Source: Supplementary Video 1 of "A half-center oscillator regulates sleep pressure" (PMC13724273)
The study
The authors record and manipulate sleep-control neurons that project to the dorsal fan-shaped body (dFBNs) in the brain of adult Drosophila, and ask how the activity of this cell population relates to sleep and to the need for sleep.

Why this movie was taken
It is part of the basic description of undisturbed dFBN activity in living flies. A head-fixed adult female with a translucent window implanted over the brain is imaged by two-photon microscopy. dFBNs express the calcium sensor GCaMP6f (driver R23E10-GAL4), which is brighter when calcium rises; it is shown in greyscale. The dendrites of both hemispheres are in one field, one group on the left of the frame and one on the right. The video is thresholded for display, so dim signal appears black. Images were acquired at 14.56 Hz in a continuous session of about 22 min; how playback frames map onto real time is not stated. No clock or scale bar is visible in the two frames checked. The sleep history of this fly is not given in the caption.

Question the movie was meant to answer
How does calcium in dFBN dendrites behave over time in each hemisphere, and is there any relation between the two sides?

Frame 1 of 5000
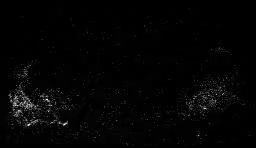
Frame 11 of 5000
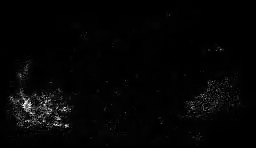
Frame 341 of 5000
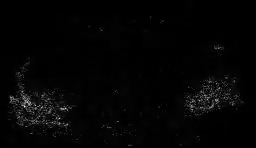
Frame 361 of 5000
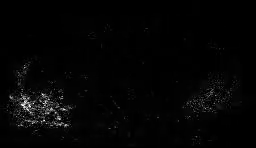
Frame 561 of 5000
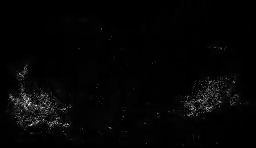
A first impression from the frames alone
The opposition is short-lived, so a faster left-right alternation may be hidden by sparse sampling. Earlier measurement: the negative correlation is strongest with no delay (about -0.16), and the avoidance is gone about 25 frames to either side. This was measured at one sample every nine frames. If every acquired frame is shown, 25 frames is about 1.7 s; if 22 min are spread evenly, about 6.6 s. Established knowledge: two populations that inhibit each other and recover through adaptation can alternate as a half-centre. Inference: alternation with a period of a few tens of frames or less would be blurred or aliased here and appear as weak zero-delay opposition. The real coupling could be much stronger than estimated.

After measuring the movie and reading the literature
Left-right alternation is real and already published
In the one fly filmed, calcium in the left and right sleep-control dendrites is weakly opposed at the same moment; the rapid left-right alternation the first reader suspected is the paper's own main result, and looking at only every ninth frame does not by itself make the opposition look weaker.

First, what could not be done. The decisive test, coherence and phase at full rate, needs frames that were not supplied, no movie shows sleep loss or blocked release, and the paper's figure images were not available. Everything measured on opposition comes from one fly.

The movie shows calcium in the dendrites of sleep-control neurons on both sides of the brain. The first reader reported a weak, brief left-right opposition and suggested that sparse sampling hides a stronger, faster alternation.

The opposition is there. With no delay the arbors correlate at about -0.16, below all circularly shifted controls and negative in 4 of 4 quarters and 16 of 19 shorter windows, several near zero. The bootstrap interval is -0.24 to -0.09. It belongs to the neuropil: the left stalk shows none (-0.01), and the small upper right patch none reliably. It is not a display trade-off, because background rises with both sides. Removing sideways motion leaves -0.18, and removing focus proxies leaves -0.14, so some contribution from focus is possible. The stated time course is wrong in detail: opposition vanishes within 9 frames when left leads and lasts about 60 when right leads, an asymmetry mostly of the first half.

The interpretation divides in two. Faster half-centre alternation is the paper's title result: correlogram minima at zero lag and a period near 2 s in 326 flies, with monosynaptic inhibition among these neurons. The proposed coherence test is in Extended Data Fig. 2b (legend only).

That sparse sampling makes the coupling look weak is not correct. It scrambles frequency but leaves equal-time correlation unbiased: simulations keep their values, and thinning this movie a further eightfold leaves the mean at -0.16, only less precise. The weak value describes alternation within larger activity that is mostly independent between sides (inference). That fits the paper's uncorrelated somata; in the soma movie 1 of 6 regions had a clear 2.4-s rhythm.

If each playback frame is one acquired frame, a 2-s rhythm would fall at 24-36 frames, where coherence is only 0.09 although an injected rhythm of 10% variance was detectable. This speaks against strong fast alternation in this fly under that mapping; under the other mapping it says nothing.

One leftover is a slow relation at 144-288 frames, coherence 0.52, family-wise p = 0.045, with unstable phase. Averaging strengthens the opposition to as much as -0.26, so slow activity contributes. It is a weak lead. Overall: real, ordinary, already reported.

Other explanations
1. Display, thresholding or compression artefact (about 5%). Against: background rises with both arbors, arbor halves agree at 0.73-0.87. For: no raw file; thresholding may distort size.
2. Brain roll or focus change (about 8%). Against: shifts hardly track brightness and r is -0.18 after regressing them; four bright specks track neither arbor (|r| up to 0.08), left and right template match move together (+0.21), and r is -0.139 after removing these. For: r does shrink, and there is no calcium-independent channel; the proxies are noisy.
3. Strong alternation concealed by sparse sampling (about 3%). Against: checks. If every acquired frame is shown, a 2-s rhythm lies at 24-36 frames, where coherence is 0.09, p = 0.47, while an injected rhythm of 10% variance gives band r -0.46. If 22 min are spread, that band test does not apply.
4. Mainly slow opposition (about 4% as the sole cause). For: averaging over 18-72 frames strengthens r to -0.18 to -0.26, and coherence is 0.52 at 144-288 frames, p = 0.007, family-wise 0.045. Against: phase is 66 degrees in the first half and 149 in the second. It may coexist with fast alternation.

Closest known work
PMC13724273 (opened, passages): nearest, the source paper. Same movie, same claim, and the same test the reader proposed (interhemispheric coherence), in 326 flies. What is left as new: nothing secure; only the check that sparse sampling does not weaken r, which is a point of method, and a weak slow lead in one fly.
PMC10097603 (opened, passages): interhemispheric competition in sleeping bearded dragons. Similar in left-right competition; differs in being winner-take-all with about 20 ms delay in REM sleep, generated in the midbrain.
PMC11934222 (opening seen in search, not opened): anticorrelated neocortical neurons in nonREM sleep of rats; different circuit.
PMC5779612 (opening seen in search, not opened): dFB neurons inhibit helicon cells; no left-right alternation in the opening seen.

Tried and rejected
Recovering full-rate frames: not possible.
Coherence peak near half-cycle phase: none above the family-wise limit.
Spectral peak in either arbor: only marginal excess at the Nyquist edge (2.6-2.8 times, limit about 2.7), with uncorrected bumps at 33-35 frames, p = 0.02-0.04.
Opposition in every part of the arbor: rejected, the stalk and upper patch show none reliably.
Motion, background, normalisation, focus proxies and noise dilution as the cause of the weak r: not supported.
Timing playback from calcium decay: not pursued, since the two movies show different compartments.

